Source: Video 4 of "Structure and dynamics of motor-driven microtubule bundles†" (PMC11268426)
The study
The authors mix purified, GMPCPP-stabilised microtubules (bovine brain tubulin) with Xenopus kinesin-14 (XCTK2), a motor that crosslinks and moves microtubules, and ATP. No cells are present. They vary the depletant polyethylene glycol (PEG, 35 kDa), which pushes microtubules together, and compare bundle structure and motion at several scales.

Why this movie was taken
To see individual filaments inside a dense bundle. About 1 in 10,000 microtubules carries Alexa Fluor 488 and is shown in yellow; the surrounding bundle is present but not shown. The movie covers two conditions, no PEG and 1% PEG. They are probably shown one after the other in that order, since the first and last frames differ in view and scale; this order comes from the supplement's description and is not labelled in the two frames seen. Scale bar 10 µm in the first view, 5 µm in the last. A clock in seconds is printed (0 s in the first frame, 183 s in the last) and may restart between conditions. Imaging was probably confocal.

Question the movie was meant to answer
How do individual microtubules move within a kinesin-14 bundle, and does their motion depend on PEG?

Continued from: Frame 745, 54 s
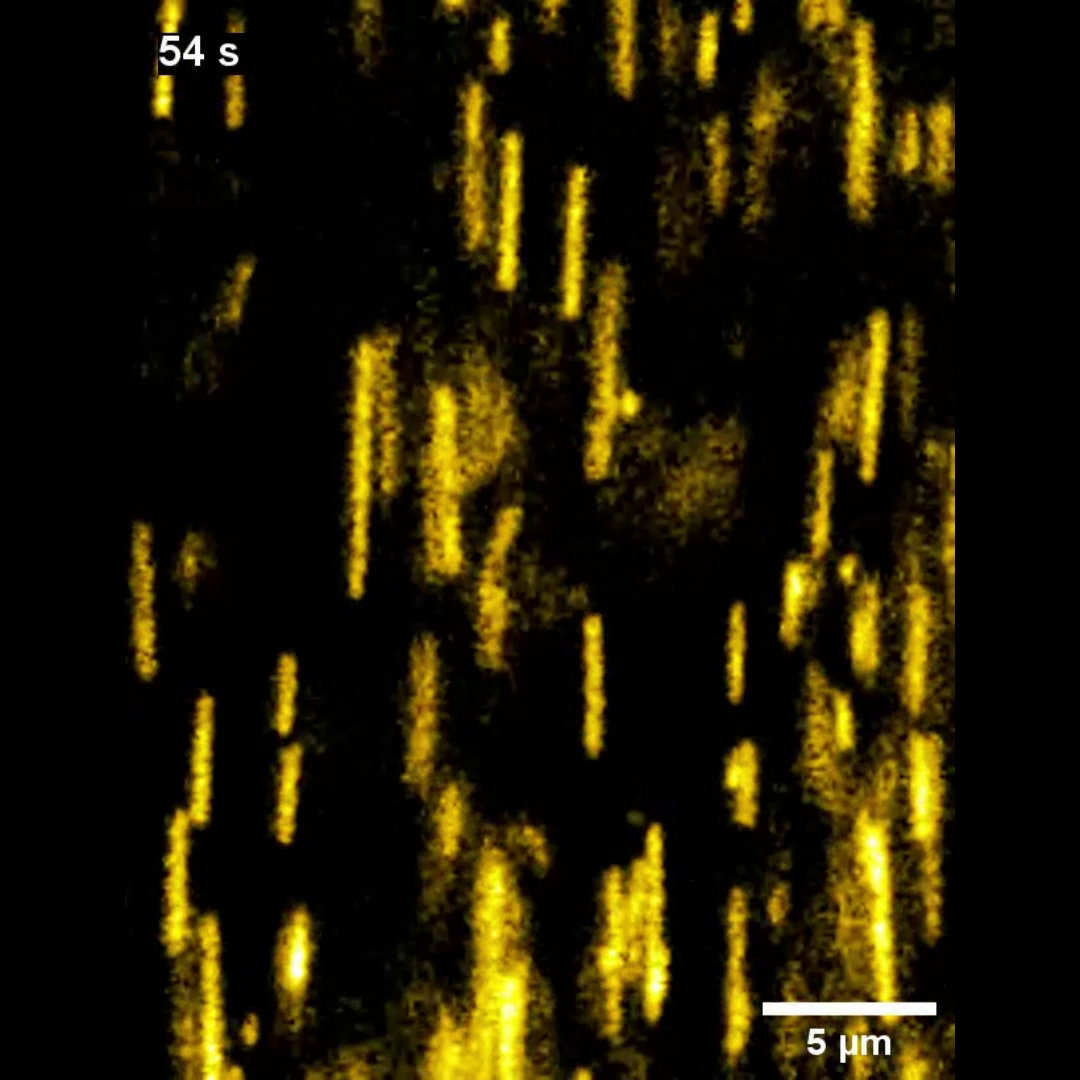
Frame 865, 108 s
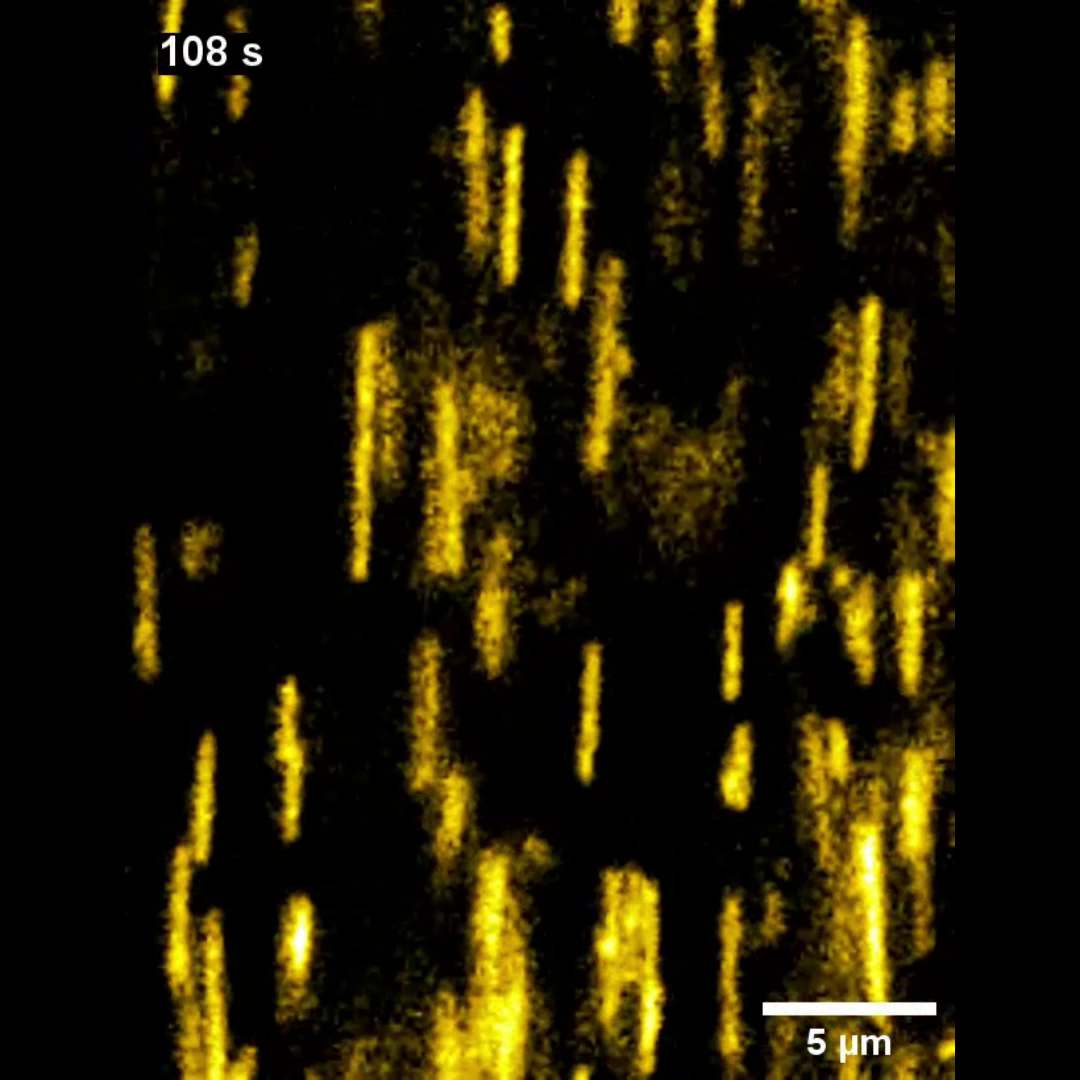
The PEG bundle still extends along its axis, with most filaments carried toward its nearer end, but individual microtubules stop and turn within it. Near one end, a filament moves about 1.5 µm outward (28 nm/s), gathering speed, and others move 0.7–1.2 µm; near the other end, several go 0.8–1.4 µm (15–26 nm/s) the opposite way, while many in between shift less than 0.5 µm.

Two filaments that had parted from one streak show a clear reversal. The upper one pauses, slips back and forth slightly, then from about 84 s runs back and overlaps its partner again by 108 s. On the opposite flank, a filament that had advanced about 1 µm now halts and hardly moves for most of the minute. Such changes suggest that the balance of XCTK2 pull on a filament shifts while packed neighbours restrain it.

Sliding is uneven too. In a tight group, one filament slides about 1.4 µm while its neighbour barely moves, and the short fragment travels another 1.4 µm (25 nm/s) along its long, almost still neighbour. Depletion probably couples filaments more closely to their surroundings, so most relative motion stays slow, though XCTK2 still drives local sliding.

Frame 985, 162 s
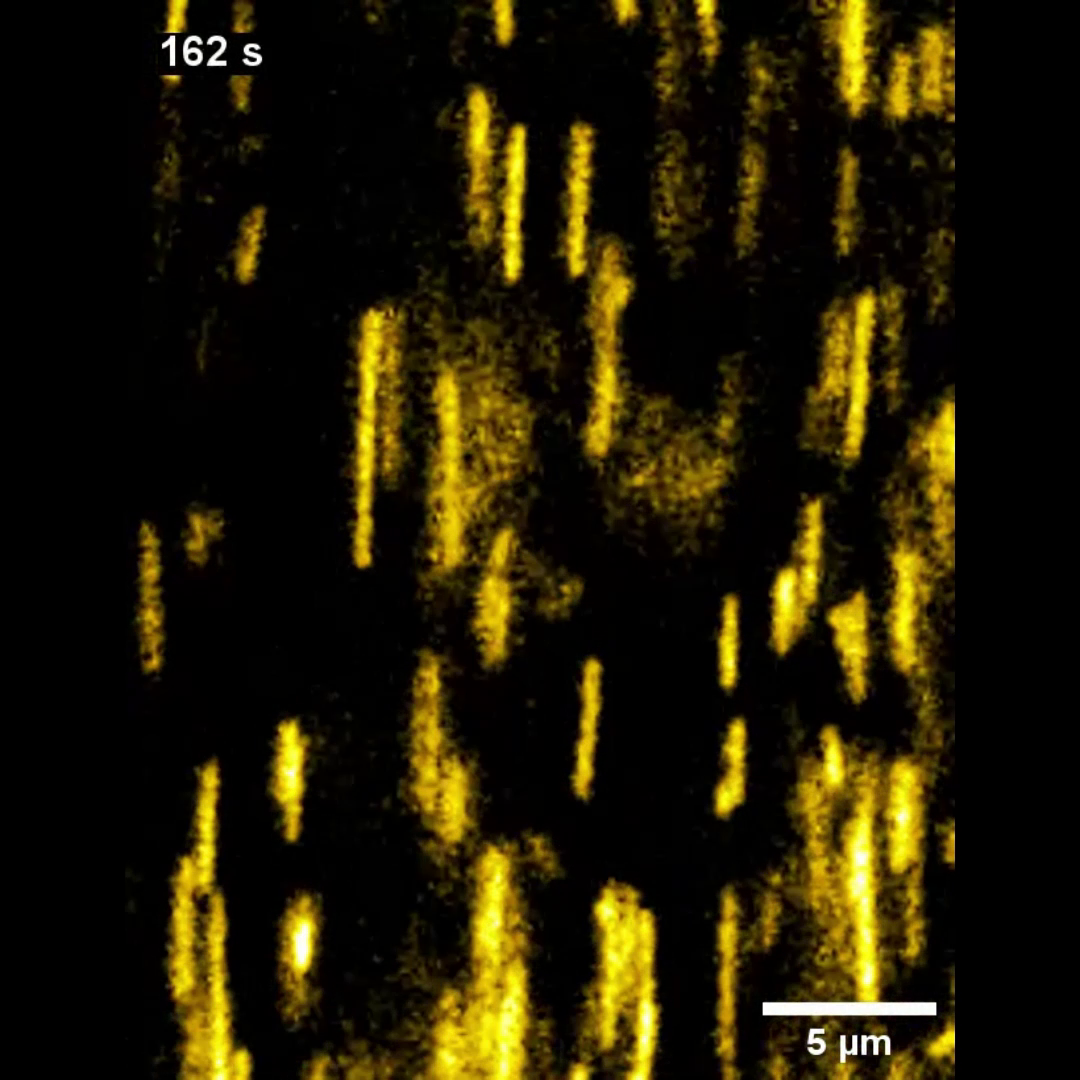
With 1% PEG, single microtubules move in fits and starts while the bundle stretches slowly. The fast filament near one end shows it best: it runs at nearly 60 nm/s until about 126 s, almost stalls for some 18 s, then runs at about 80 nm/s. It covers roughly 2.7 µm in all, about 50 nm/s, so depletion has not removed the motors' ability to move a filament as fast as without PEG, at least in bursts. Most others there move only 0.5–1 µm (roughly 10–19 nm/s), and a long streak parts into two filaments.

The filament that turned around in the last interval keeps going back over its partner; their shared streak shortens by about 1.2 µm and brightens while the partner's far end stays nearly put. On one flank, the filament that had stalled now reverses, sliding about 1 µm alongside a nearly still neighbour, while another about 3 µm away moves 0.6 µm the opposite way. The short fragment speeds up to about 34 nm/s along its long neighbour.

XCTK2 therefore still drives sliding between packed filaments. Pauses and reversals could reflect changing crosslinked neighbours, or contacts that stick and then give way; the tracers alone cannot tell which.

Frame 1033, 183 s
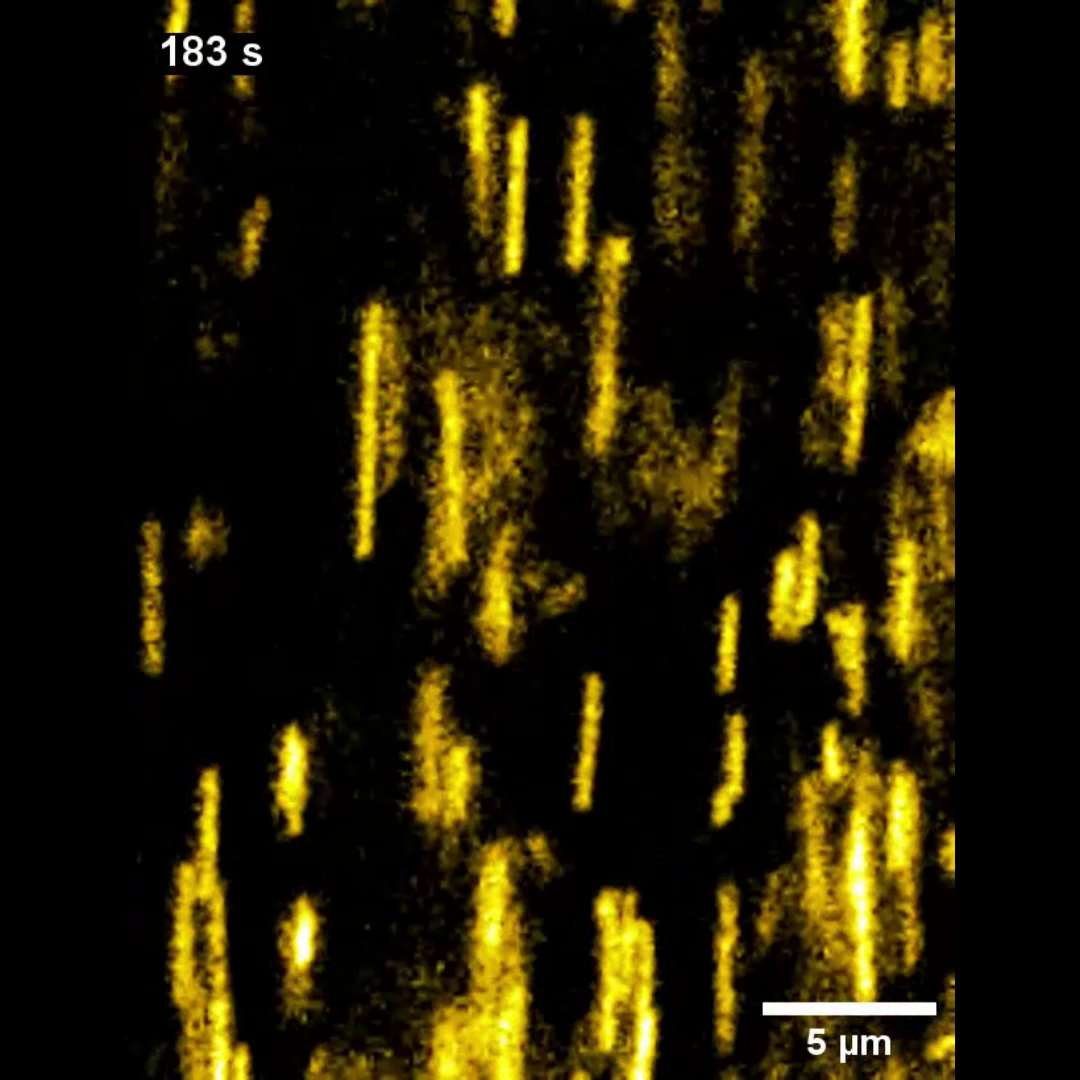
With 1% PEG, XCTK2 still appears to slide closely packed microtubules past each other while the bundle slowly extends. In the crowded group on one flank, two neighbours less than 1 µm apart have each moved about 0.4–0.5 µm in opposite directions, going from staggered to nearly side by side. Their relative speed, about 40–45 nm/s, is below the 60–75 nm/s of pairs without PEG, but this is the clearest antiparallel-like sliding in this bundle. One of the two has now undone its early advance and passed its starting point.

The short fragment nears the far end of the long filament it has followed, at about 50 nm/s, its fastest yet. Elsewhere filaments continue toward the two ends, mostly at 10–20 nm/s, while some hardly move. No late slowdown stands out over these 21 s, so motors probably still have ATP.

Two-way sliding therefore survives depletion, but most neighbours now differ little in speed, and the slow extension stands out because that counter-motion is weaker, not because the bundle stretches faster. Tighter packing and greater friction could explain this, as could different motor density or polarity sorting; the tracers alone cannot settle the cause.

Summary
Stabilised microtubules, XCTK2 and ATP form a dense, aligned bundle that rearranges internally. The motor's tail holds one filament while its heads pull on a neighbour, so antiparallel pairs should slide apart. Polarity was not marked.

Without PEG (0–195 s), labelled filaments streamed both ways along one axis. Neighbours passed each other at relative speeds of about 60–77 nm/s, overlaps telescoped apart, and some filaments stayed nearly still. The fastest ran at 55–80 nm/s; one well-tracked filament averaged 43 nm/s over 0–108 s. Between about 63 and 90 s several filaments reversed in the same sense, and most movers then shared one direction. Alignment persisted, with no visible buckling.

With 1% PEG (clock restarted, 0–183 s), most filaments moved slowly toward the nearer end of the view. The median speed of followed filaments was about 4 nm/s, against 13 without PEG. Motion was uneven in time: one filament ran at nearly 60 nm/s, almost stalled for 18 s, then ran at about 80; two others reversed. A short fragment slid over 5 µm along a long, nearly still filament.

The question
Without PEG, microtubules slide both ways past close neighbours. With 1% PEG they still slide, but typically about three times more slowly, with less counter-streaming and with pauses, bursts and reversals. The peak speeds of the fastest filaments are similar.

Both bundles probably extend, at similar rates: filament velocity changed by about 0.5 nm/s per µm along the axis without PEG and 0.4 with it. What PEG changed was the scatter around that trend, about 15 nm/s without and 6 with it. Extension therefore looks more obvious with PEG because counter-streaming is weaker, not because stretching is faster.

Another movie of this study supports this: lines bleached across a different bundle split into two without PEG, parting at roughly 80 nm/s, but each stays single with 1% PEG. The tracers alone cannot establish the cause, since only two bundles are shown, polarity is unmarked and drift is possible. The study's bleaching movie covers intermediate PEG levels, and its description reports splitting and non-splitting bundles coexisting at 0.2–0.5% PEG.

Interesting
1. PEG may remove counter-streaming without stopping extension. A pair of mid-view filaments with PEG went from 11.6 to 15.8 µm apart, about four times faster than the bundle-wide trend predicts, so single pairs mislead. Tracks were few (77 and 32), and crowded filaments were under-counted. Confidence is moderate. Test: measure sliding and extension in the same bundles, by tracers plus bleached lines, across PEG levels.

2. Without PEG, near-synchronous reversals at 63–90 s left roughly three times as many movers going one way as the other by 90–108 s. Shared drift of about 10 nm/s may explain the balance, but one filament went from near rest to about 60 nm/s. Confidence is moderate for the event, low for its cause. Test: track relative to fixed beads, with polarity-marked filaments.

3. With PEG, one flank filament advanced about 1 µm by 54 s, stalled until about 108 s, then went back about 1.5 µm by 183 s; another reversed near 84 s. Changing neighbours might reverse the net pull, or packed contacts may stick and release. Reversals also occur without PEG, so they are not a signature of depletion. Confidence is high for the reversals, low for the cause. Test: vary PEG and motor concentration separately and measure pause and reversal times.

